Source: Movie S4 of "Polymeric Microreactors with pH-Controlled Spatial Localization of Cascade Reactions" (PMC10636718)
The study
The authors use microfluidics, with oleyl alcohol as the oil phase, to make cell-sized vesicles from the block copolymer PB-PEO (pGUVs), and test them as synthetic microreactors. No living cells are used. The vesicles enclose two polyelectrolytes, DEAE-dextran and carboxy-amylose, typically 5 mg/mL each in 300 mM HEPES; the charge of DEAE-dextran depends on pH.

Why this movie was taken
It follows vesicles that already contain coacervate droplets (liquid-like, membraneless droplets of the two polyelectrolytes) after the outside medium is brought to high pH. Single greyscale panel, apparently transmitted light, with no fluorescent marker visible. Many vesicles share the field. The printed clock (apparently h:min:s) runs from 0 to about 29 min 45 s. A white scale bar is at lower left; its length is not given. The exact pH and the moment of its change are not stated for this movie.

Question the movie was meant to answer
How do the vesicles and their contents behave over time at high pH?

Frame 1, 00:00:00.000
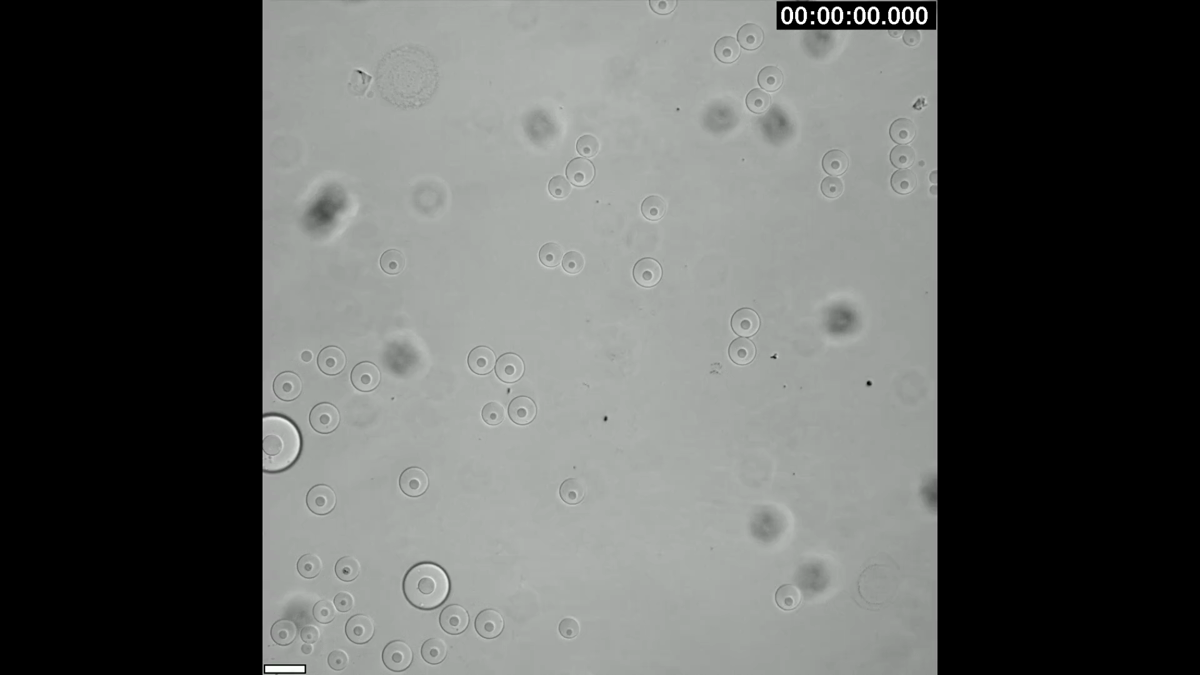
Each vesicle is a synthetic, non-living compartment: a PB-PEO polymer membrane encloses a fixed stock of DEAE-dextran, a polycation, and carboxy-amylose, a polyanion. When the amines of DEAE-dextran are protonated, the two chains pair, release counterions and separate into a dense, polymer-rich coacervate surrounded by dilute solution. Raising pH should strip protons from those amines, while the carboxylates stay charged. The experiment therefore asks whether an outside alkaline shift crosses the membrane and dissolves the droplet, and whether the vesicle survives with its polymers still inside.

At clock zero the vesicles are in the condensed state. Nearly every focused vesicle holds one smooth, round coacervate, visible because its refractive index differs from the lumen. One sphere per vesicle suggests that smaller liquid droplets fused earlier and that interfacial tension rounds the product. Larger vesicles tend to hold larger droplets, as expected if each encapsulated a similar polymer concentration. The membranes are round and intact, including where neighbours touch, so there is no sign of osmotic collapse. Two much larger compartments have heavy, dark rims and may retain oil or differ in contents. If alkali has already arrived, it has not yet visibly dissolved the coacervates.

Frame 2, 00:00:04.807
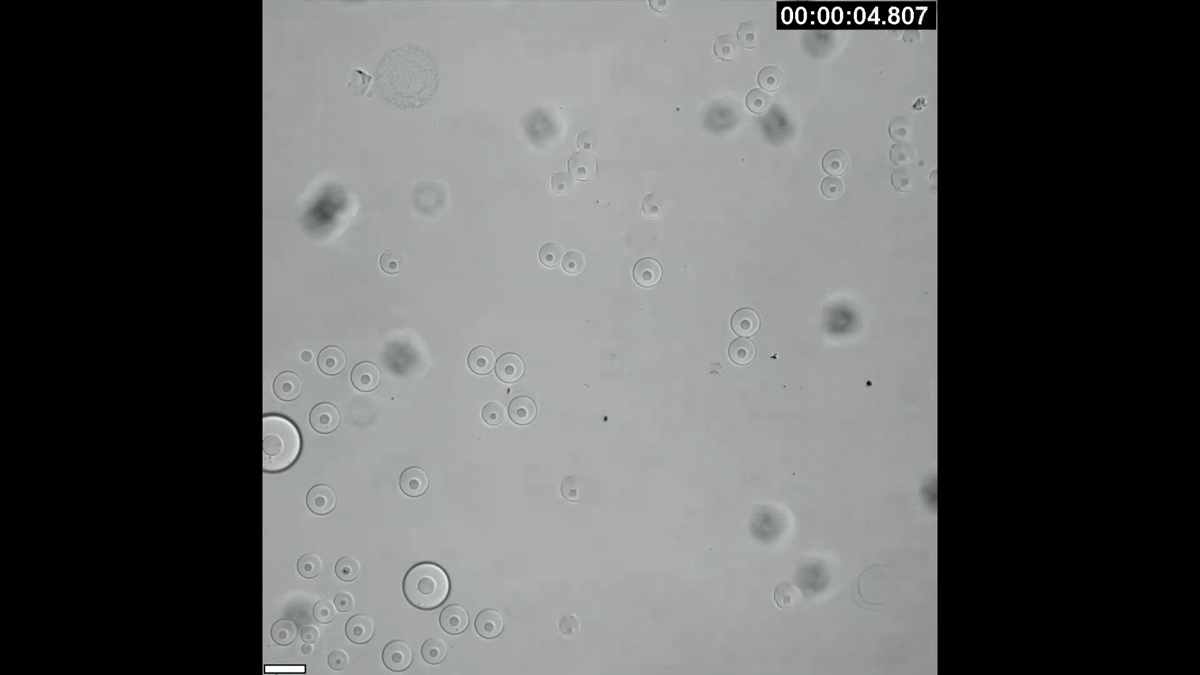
The condensed state holds over these five seconds: in every vesicle that stays sharply resolved, the coacervate is still a single round droplet of about the same size, and the membrane is still circular. Vesicle volume shows no obvious change either, so there is no visible swelling or shrinkage from an osmotic imbalance. If hydroxide has begun to cross the PB-PEO membrane, it has not yet removed enough charge from DEAE-dextran to break its pairing with carboxy-amylose. The HEPES buffer would be expected to slow that change, but the time of alkali arrival is unknown.

Some vesicles, including the cluster of three and several singles, seem to have broken outlines and clipped droplets. These have blocky, straight-edged gaps typical of video compression, so they are not evidence of rupture or dissolution. Several of them have shifted slightly while neighbours stayed put, probably because loose vesicles drift in weak flow and the others rest on or adhere to the chamber floor.

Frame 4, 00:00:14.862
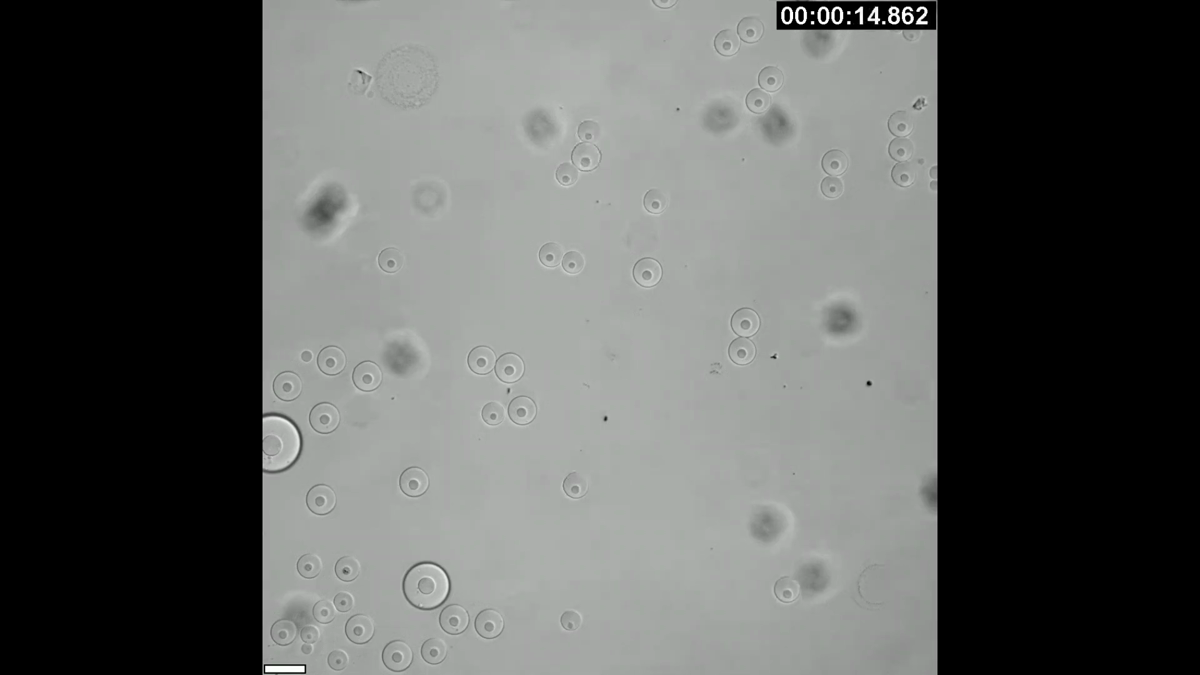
The vesicles remain in the condensed state about 15 seconds into the recording, with no visible sign that alkali has weakened the pairing of DEAE-dextran with carboxy-amylose. Each clearly focused vesicle keeps one compact, round coacervate of about the same size, and neither swelling nor shrinkage is evident. The vesicles that looked broken in the last frame are whole again, each with its droplet, which confirms that compression caused the gaps.

The cluster of three and a nearby single vesicle have drifted a short way in roughly the same direction, while neighbouring pairs have hardly moved. This fits weak flow acting on loose vesicles. The three members stay in contact and do not fuse, so their membranes may adhere weakly, although shared flow alone could keep them together. Their droplets travel with them. Many coacervates sit off-centre toward the same side, probably because the dense phase settles against the vesicle wall on a slightly tilted stage, though oblique viewing could look similar.

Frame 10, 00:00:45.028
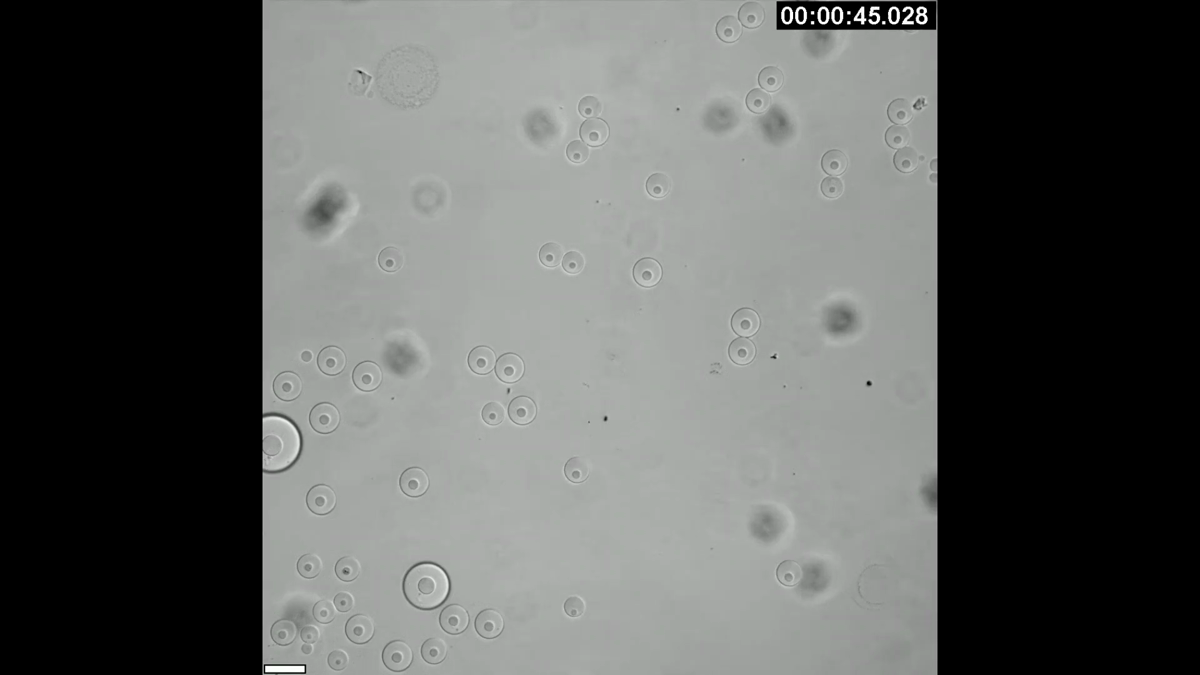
The polyelectrolytes stay condensed at 45 seconds. Every clearly focused vesicle, whether moving or stationary, still holds one round coacervate with a sharp edge and no obvious change in size. The membranes remain circular and the vesicles keep their size. DEAE-dextran therefore still appears to carry enough charge to bind carboxy-amylose; either little alkali has reached the lumen or the HEPES is absorbing it.

The main change is transport. Loose singles, a pair and two chains of three all drift the same way, while many others stay fixed, probably resting on or stuck to the floor. The drift runs roughly opposite to the side where the droplets sit, so flow explains it better than vesicles sliding down a tilt. Stationary vesicles show the same droplet offset, so drag during drift is not its cause. One chain bends as it moves, yet its members stay together without fusing, which suggests weak contacts that can pivot.

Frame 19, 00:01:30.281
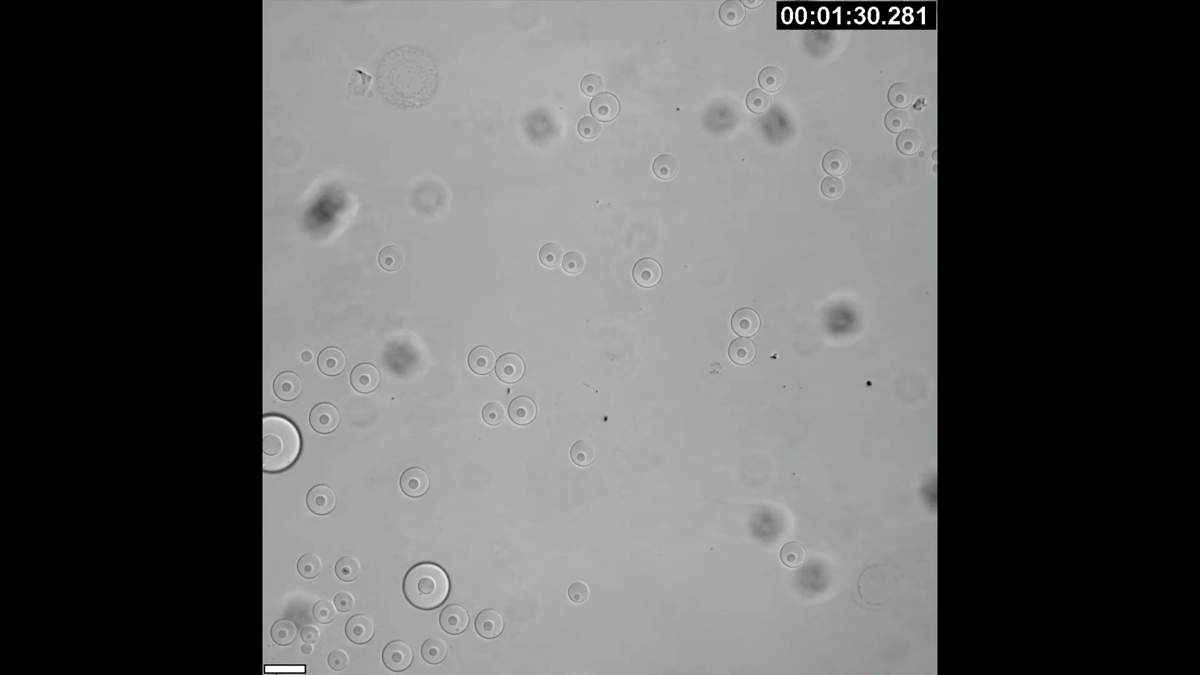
The polyelectrolytes remain paired at 90 seconds. Each focused vesicle still holds one sharp-edged coacervate of about the same size inside a round, intact membrane. Any loss of charge on DEAE-dextran is still too small to visibly dissolve or shrink the dense phase, and no osmotic volume change is apparent.

The loose vesicles keep drifting the same way at a fairly steady pace, as expected for a slow, persistent flow. Mobility does not sort by size: a small pair stays fixed while a trio with a larger member travels. Attachment to the floor therefore probably decides which vesicles move. Both drifting trios bend further as their members pivot around the contacts, without separating or fusing, which supports weak, flexible adhesion. Their droplets keep the same offset as those in stationary vesicles instead of visibly turning with the chain, so the liquid coacervates are probably free to settle inside the lumen, though the vesicles could also slip past one another without rotating.

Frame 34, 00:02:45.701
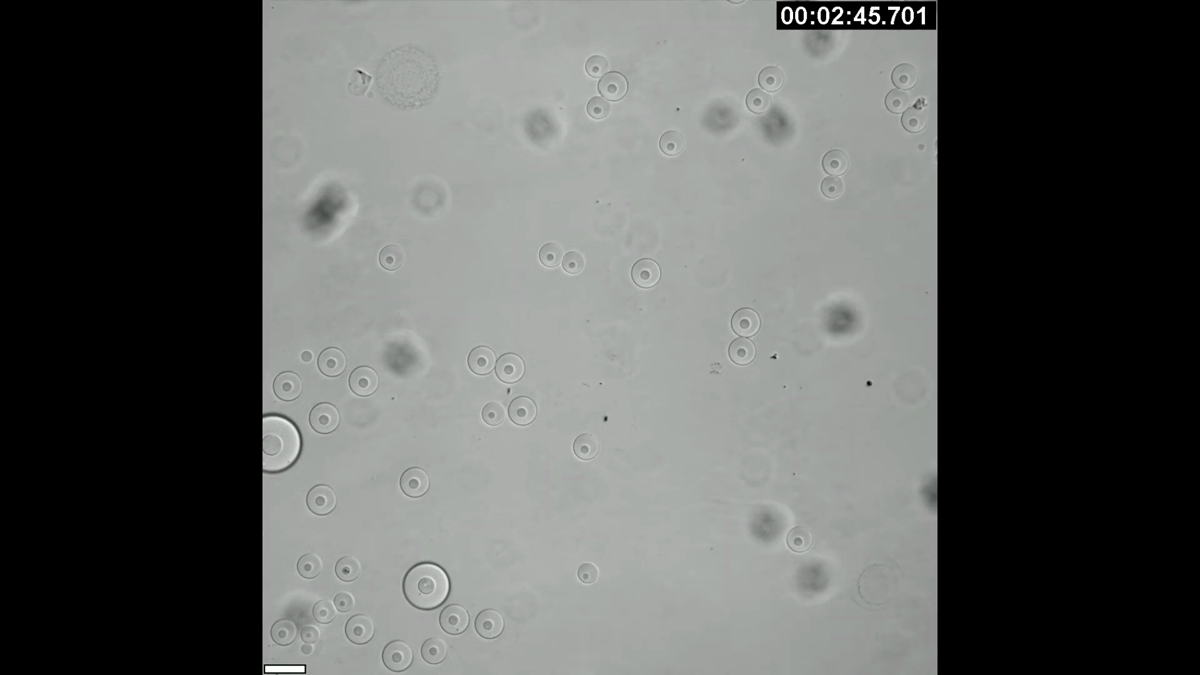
The polyelectrolytes remain paired at 2 min 45 s: nearly every focused vesicle still holds one sharp, round coacervate of about the same size, without obvious swelling or shrinkage. Alkali has still not visibly overcome the attraction between DEAE-dextran and carboxy-amylose.

One vesicle is the exception. A small, stationary member of the crowded lower-left group is intact with its droplet at 2:10 and gone by about 2:16, leaving only a faint smudge that fades over the next half minute. It could not have left at the observed drift speed, and the smudge is probably collapsed membrane or released polymer, so it most likely burst. One loss among many intact vesicles does not show a general alkali effect.

Drift continues in the same direction, but at different speeds: some singles travel about a vesicle diameter, while one near the centre moves about a quarter of that. Floor contact therefore probably slows vesicles by degrees rather than simply holding or freeing them. Both trios stay joined without fusing.

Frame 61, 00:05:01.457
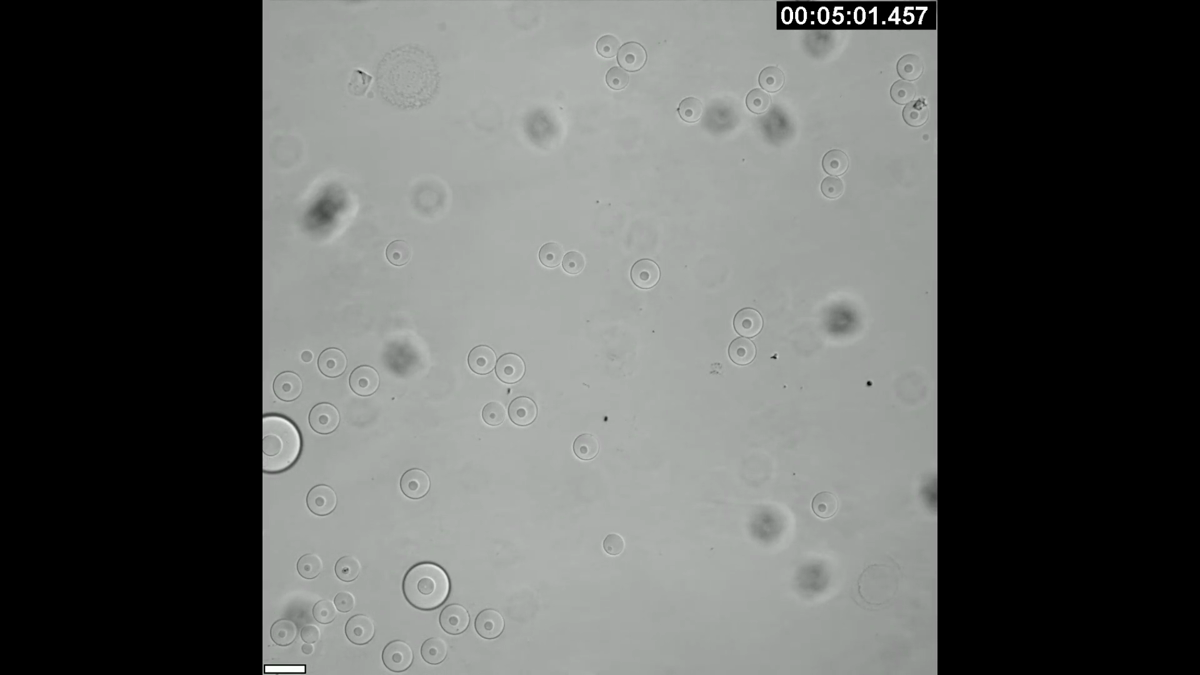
The polyelectrolytes remain condensed in most vesicles at 5 minutes, but in the smallest the pairing is already failing. One of the smallest in the lower-left group has lost its visible droplet, and the lone drifting one below centre holds only a small, faint remnant. Both faded over the last minute while larger neighbours kept sharp droplets, so a focus shift is an unlikely cause. Small vesicles have more membrane per unit of buffer, so hydroxide entry or proton exit should raise their pH sooner and discharge DEAE-dextran first.

The membranes stay round, but stationary vesicles are now about 1% wider than at the start, on both sides of the field. This slight rise begins after about 3:00, before most droplets weaken, so water is probably starting to enter. No further vesicle disappears, so the earlier loss looks isolated.

Flow persists in the same direction, with free singles moving at a roughly steady pace. The upper-middle trio folds further into a compact bend without fusing. The upper-right trio moves much less, with its lowest member against fixed debris that may be holding it back.

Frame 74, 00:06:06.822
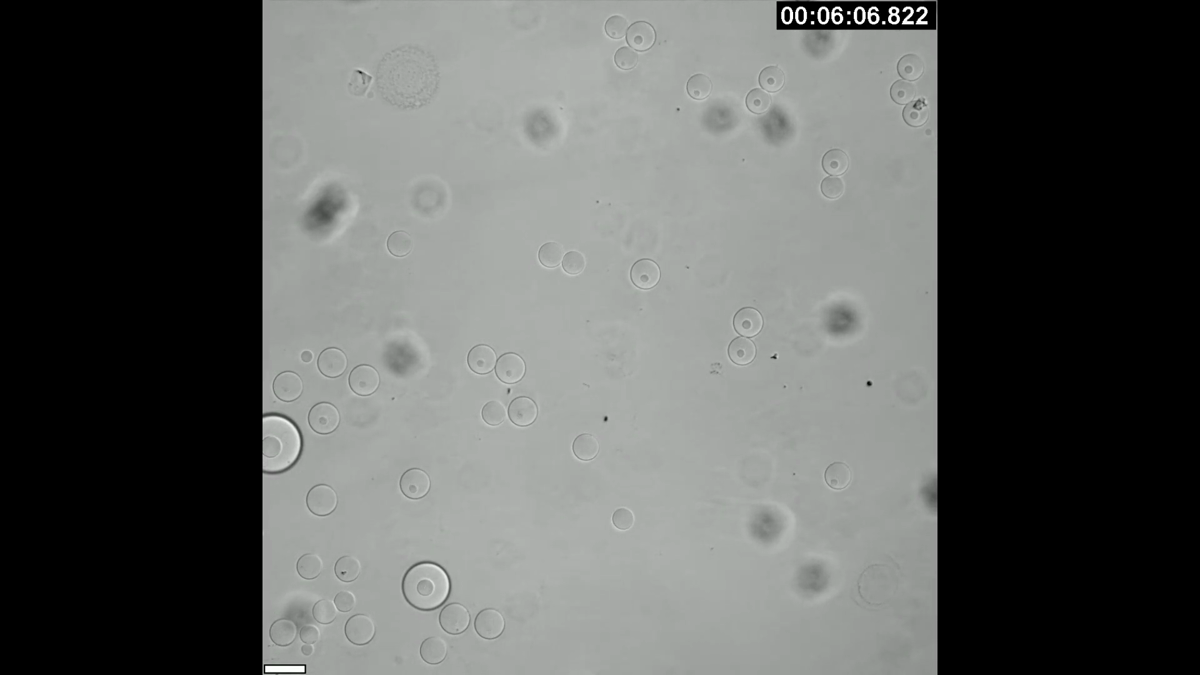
The alkaline shift has now reached the vesicle interiors, and the coacervates are dissolving widely. In a vesicle just below centre, the single droplet shrinks, fades and is gone within about 50 seconds, while the membrane stays round and unbroken. DEAE-dextran is probably losing protons and releasing carboxy-amylose, so both chains mix into the lumen. Their retention there cannot be seen directly. The vesicles also swell slowly: stationary ones are nearly 3% wider than at the start, including those that still hold droplets, so the widening does not wait for dissolution.

Small vesicles tend to clear first, but size is not the whole story: many lower-left vesicles have lost their droplets, while vesicles of similar size toward the upper right still hold theirs. Alkali probably reaches threshold first at the lower left. The drift comes from that side, but diffusion from there could give the same order. The large, heavy-rimmed compartments keep their droplets.

One stationary vesicle at the bottom edge vanishes between 5:46 and 5:51, leaving a faint smudge, probably by bursting. It still held a droplet, so the earlier loss was not isolated, though most membranes survive dissolution.

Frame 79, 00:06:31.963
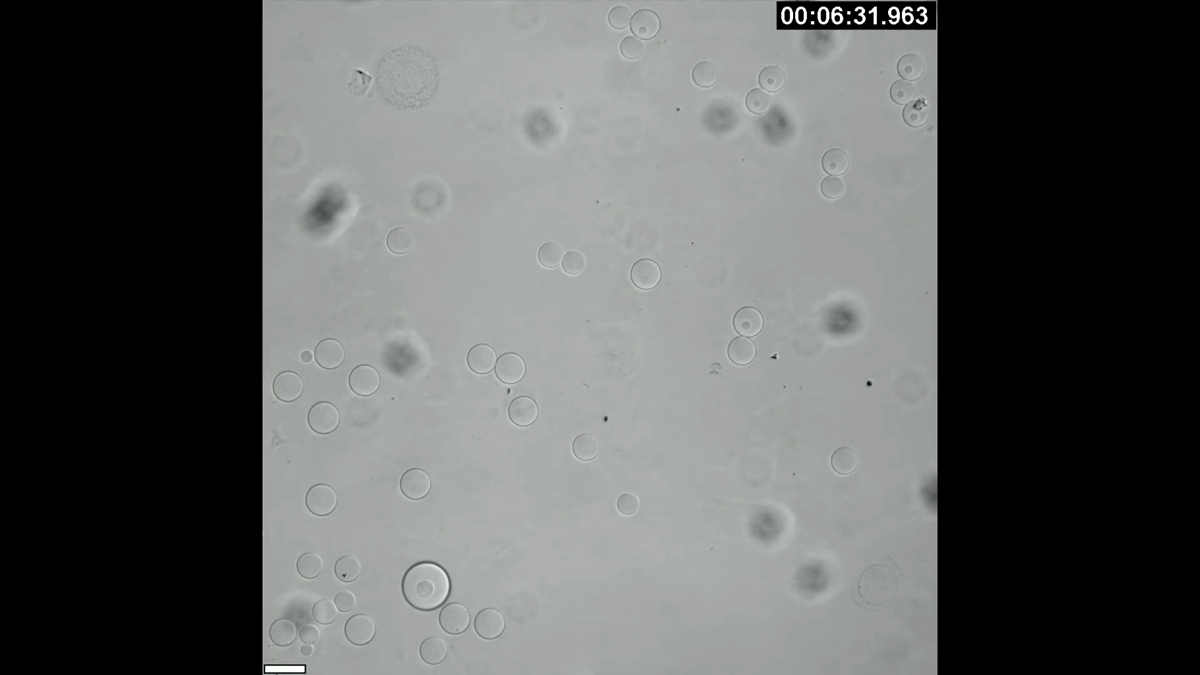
The dissolution wave sweeps across the field: within about 25 seconds nearly all the remaining left-hand vesicles lose their coacervates. In the touching pair left of centre, both droplets are gone by 6:21; the single vesicle below them fades more gradually and clears by 6:31. These membranes stay round and keep widening slowly, to about 3–4% above their starting diameter. Vesicles toward the upper right mostly keep their droplets, as expected if alkali comes from the lower left. Within a touching pair right of centre, the slightly smaller member clears first, so size matters even between neighbours in the same medium.

Two compartments fail. A small, already cleared vesicle is reduced to a faint smudge by 6:16, probably membrane remnants or released polymer dispersing. The heavy-rimmed compartment at the left edge disappears between 6:21 and 6:31, still carrying its droplet and leaving debris, so it probably ruptured and was not simply an oil drop. Rupture thus occurs both before and after dissolution. It happens while vesicles across the field are swelling, so osmotic tension may contribute, although the left-edge compartment itself had widened by less than about 2%. The other heavy-rimmed compartment keeps its droplet, now softer-edged.

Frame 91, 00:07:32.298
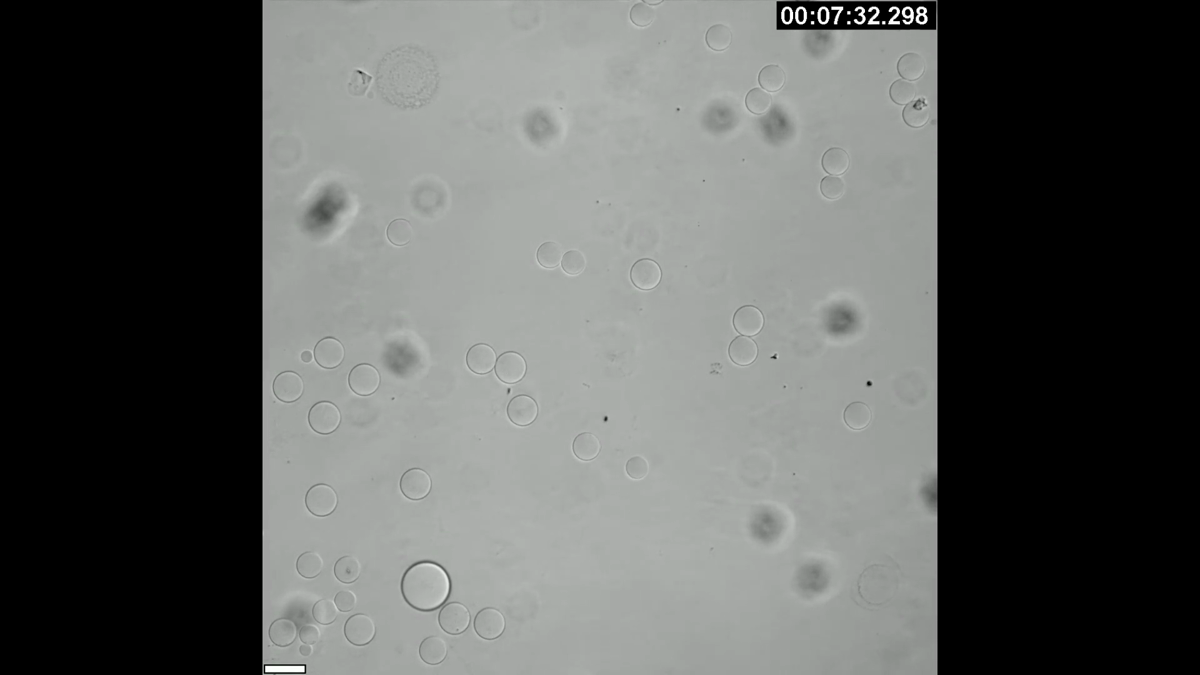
The polyelectrolytes finish remixing over this minute, leaving every focused vesicle without a visible coacervate. The upper member of the touching pair right of centre loses its droplet between 6:37 and 6:52. The trio near the upper-right edge is among the last, clearing by about 7:22. Vesicle size and position together explain most of the spread in clearing times: smaller and nearer the lower left means earlier. Clearing crosses the field at least thirty times faster than the vesicles drift, so the slow carriage seen at the floor cannot by itself deliver the alkali; faster flow above or diffusion of base must. Minutes of little change followed by loss within tens of seconds suggest a threshold: HEPES and DEAE-dextran probably absorb the incoming base until too few charged amines remain to hold the dense phase together.

The surviving heavy-rimmed compartment also clears by 6:52, later than its smaller neighbours, as its lower surface-to-volume ratio would predict. Its contents evidently respond to alkali, so it is not simply an oil drop, although its wall may retain oil.

No further rupture is evident; the top trio is drifting out of view. Membranes stay round but keep swelling, now about 6% wider than at the start, or nearly a fifth more volume. Dissolution does not require bursting, but polymer retention remains unseen.

